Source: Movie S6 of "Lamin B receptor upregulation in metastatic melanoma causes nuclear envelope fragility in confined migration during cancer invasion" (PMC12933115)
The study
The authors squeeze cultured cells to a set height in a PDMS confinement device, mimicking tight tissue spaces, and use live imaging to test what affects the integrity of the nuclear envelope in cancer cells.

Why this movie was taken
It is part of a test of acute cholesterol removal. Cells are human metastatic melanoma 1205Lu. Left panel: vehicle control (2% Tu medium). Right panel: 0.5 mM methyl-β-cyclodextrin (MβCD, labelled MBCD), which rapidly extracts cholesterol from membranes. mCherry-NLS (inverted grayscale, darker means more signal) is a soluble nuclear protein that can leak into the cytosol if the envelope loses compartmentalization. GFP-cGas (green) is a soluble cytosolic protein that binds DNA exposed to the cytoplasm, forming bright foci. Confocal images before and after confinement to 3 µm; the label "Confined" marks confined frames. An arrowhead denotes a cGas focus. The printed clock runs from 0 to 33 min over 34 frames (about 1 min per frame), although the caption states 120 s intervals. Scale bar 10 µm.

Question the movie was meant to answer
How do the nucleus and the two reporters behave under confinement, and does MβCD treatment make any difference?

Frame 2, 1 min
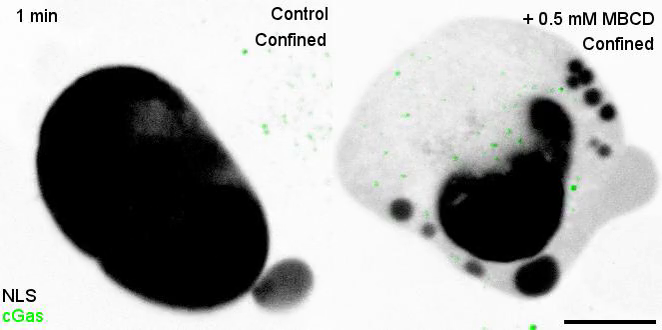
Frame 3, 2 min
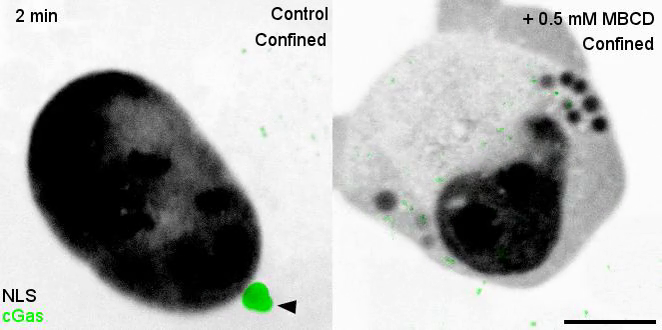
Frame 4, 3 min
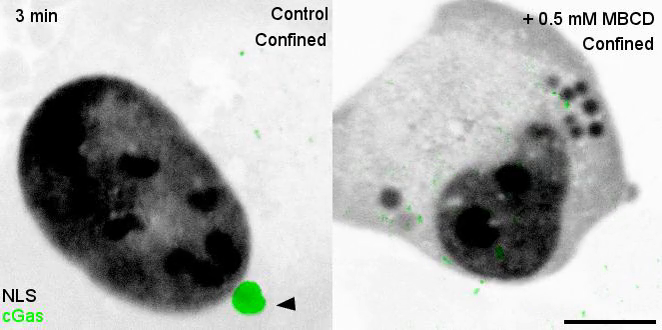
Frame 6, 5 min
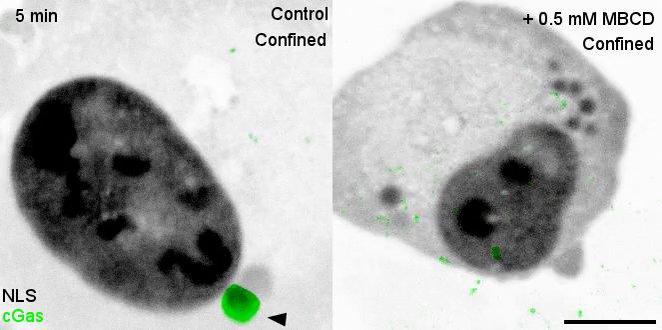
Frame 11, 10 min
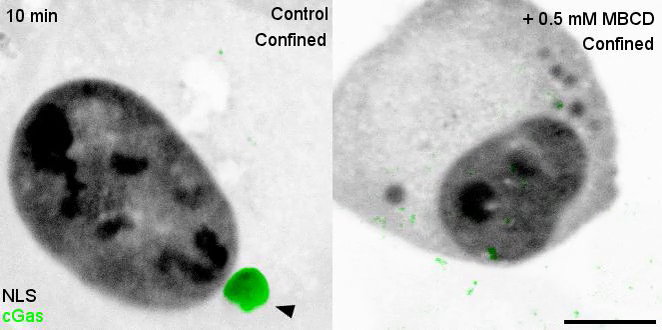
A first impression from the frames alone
One rupture site behaves like a relief valve: repeated NLS filling, abrupt emptying and stepwise nuclear loss. Seen: the cGAS-coated body, or a bulge beside it, fills with mCherry-NLS over minutes. It loses that signal within one frame at 7-8, 11-12, 19-20 and 27-28 min, after the first rupture at 1-2 min. Intervals are about 6, 4, 8 and 8 min. Nuclear NLS pauses before several of these events and falls again after the 7-8 and 27-28 min ones. The treated nucleus stays nearly level meanwhile, so bleaching is a poor explanation. Established: ESCRT-III can reseal ruptures within minutes, and blebs can rupture more than once. Inference: steady confinement plus repair could give a cycle of seal, pressurise and tear. If so, one persistent cGAS focus hides several barrier failures and recoveries.

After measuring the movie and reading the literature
One torn nuclear spot refills and empties repeatedly
In one squeezed melanoma cell, a single tear site in the nuclear envelope refilled with nuclear protein and suddenly emptied four times after the first rupture, so one lasting DNA-leak marker can hide several leaks; none of 20 tear sites in eight other cells did this.

Tests first. Resealing needs a membrane marker, a repair-protein marker or a stack through depth; none exists in these files. Repetition elsewhere was tested and came out against generality: 0 of 20 cGAS bodies in eight other cells cycled, against four cycles at the one body here. Thinning this movie to every second frame still shows three or four drops, so coarse sampling is not the reason. This is a single-cell observation.

What is seen is clear. After the first bleb bursts, the cGAS-coated herniation gains nuclear protein over several frames and loses 26, 51, 36 and 40% of its reading between single frames. Beside it a cGAS-free bulge triples in area over frames 6-8, then disappears; a fainter one on the opposite side is lost at frame 21. The nucleus recovers slightly before two drops and declines after them, but was already falling at the 12-13 drop and did not step at 20-21. Cytosolic signal is higher two frames after the drops (permutation p = 0.003, circular shift p = 0.04) but not reliably after one frame, and dips at 28-29. Outlines stay equally sharp through the drops, apart from one local edge measure at frames 27-29, so focus is an unlikely cause.

The inference is that a barrier was regained: a soluble protein cannot stay several-fold concentrated in an open pocket. That is firm for the two bulges and weaker for the other two drops. The same hole may reseal and tear, or new blebs may burst beside the old wound; a shifting chromatin plug may explain the drop without nuclear loss. Pressure and ESCRT repair are untested.

The paper partly contains this. Supplementary Fig. S5F appears to print this cell, and its '30 min' panel matches frame 8 with the refilled bulge, but only the cGAS focus is marked. The text describes blebs that fill and burst, and cells are scored at end points. The figure's labels, the movie clock and the caption disagree, so the spacing of 4-8 frames cannot be turned into minutes with confidence.

Elsewhere, repeated rupture in one bleb is known (PMC13761373), as are repetitive ruptures whose recovery slows without CHMP4B (PMC4962089). What remains is a well-resolved new case: in one confined cell, a herniation already marked by cGAS refilled and emptied four times. It cautions against reading one persistent focus as one rupture, without saying how often this happens.

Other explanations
1) Fresh blebs forming and bursting beside an old wound, rather than the same hole sealing and tearing. For: the two bulges lie on opposite sides. Against: NLS inside the cGAS body drops each time too. About 0.35; cannot be separated from same-hole resealing here. 
2) Chromatin plug or changing neck flow with a body that always leaks. For: no nuclear step at 20-21; body refills at 13-15 while the nucleus still falls. Against: bulges need their own barrier. About 0.2 as main account; may explain one or two events. 
3) Focus or tilt. For: single plane, body changes shape, one local edge measure widened at 27-29. Against: cGAS edge and nuclear perimeter unchanged at the drops. About 0.07. 
4) Bleaching or display rescaling: cannot give local one-frame drops or rises. About 0.02. 
5) Other rupture sites out of plane driving nuclear loss: not excluded.

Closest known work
Nearest: PMC13761373 (opened). Same: repeated ruptures in one persistent bleb, 2.2 per bleb in wild-type MEFs and 4.6 with VPA. Differs: unconfined cells; in the passages read, no NLS refilling of a cGAS-coated herniation. 
PMC4962089 (opened): repetitive ruptures in lamin A/C-deficient nuclei, fast recovery half-time 13 min, slowed by CHMP4B knockdown. Differs: scored per nucleus. 
PMC13618999 (opened, keyword passages only): nothing on such cycles in what was returned. 
PMC12933115 (source, opened): first fill-and-burst. 
PMC12583611, PMC8657813, PMC11445188: not opened, abstract openings only. 
Left as new: visible refill and emptying of a body already coated with cGAS, four times under steady confinement, in one cell.

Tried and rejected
Nuclear step at every event: rejected, 2 of 4 clear. Fixed period: rejected, 4, 8, 8 frames. General feature of cGAS bodies: rejected for the files at hand, 0 of 20. Coarser sampling as the reason for absence elsewhere: rejected by subsampling. CHMP2A dependence: one siCHMP2A cell, two bodies, no cycle, but controls lack it too, so uninformative. Immediate cytosolic rise at each drop: not supported. First bulge-area trace was dominated by background and replaced; first cGAS edge test failed and was repaired. Control versus MBCD: not testable, one cell each and no focus in the treated cell.

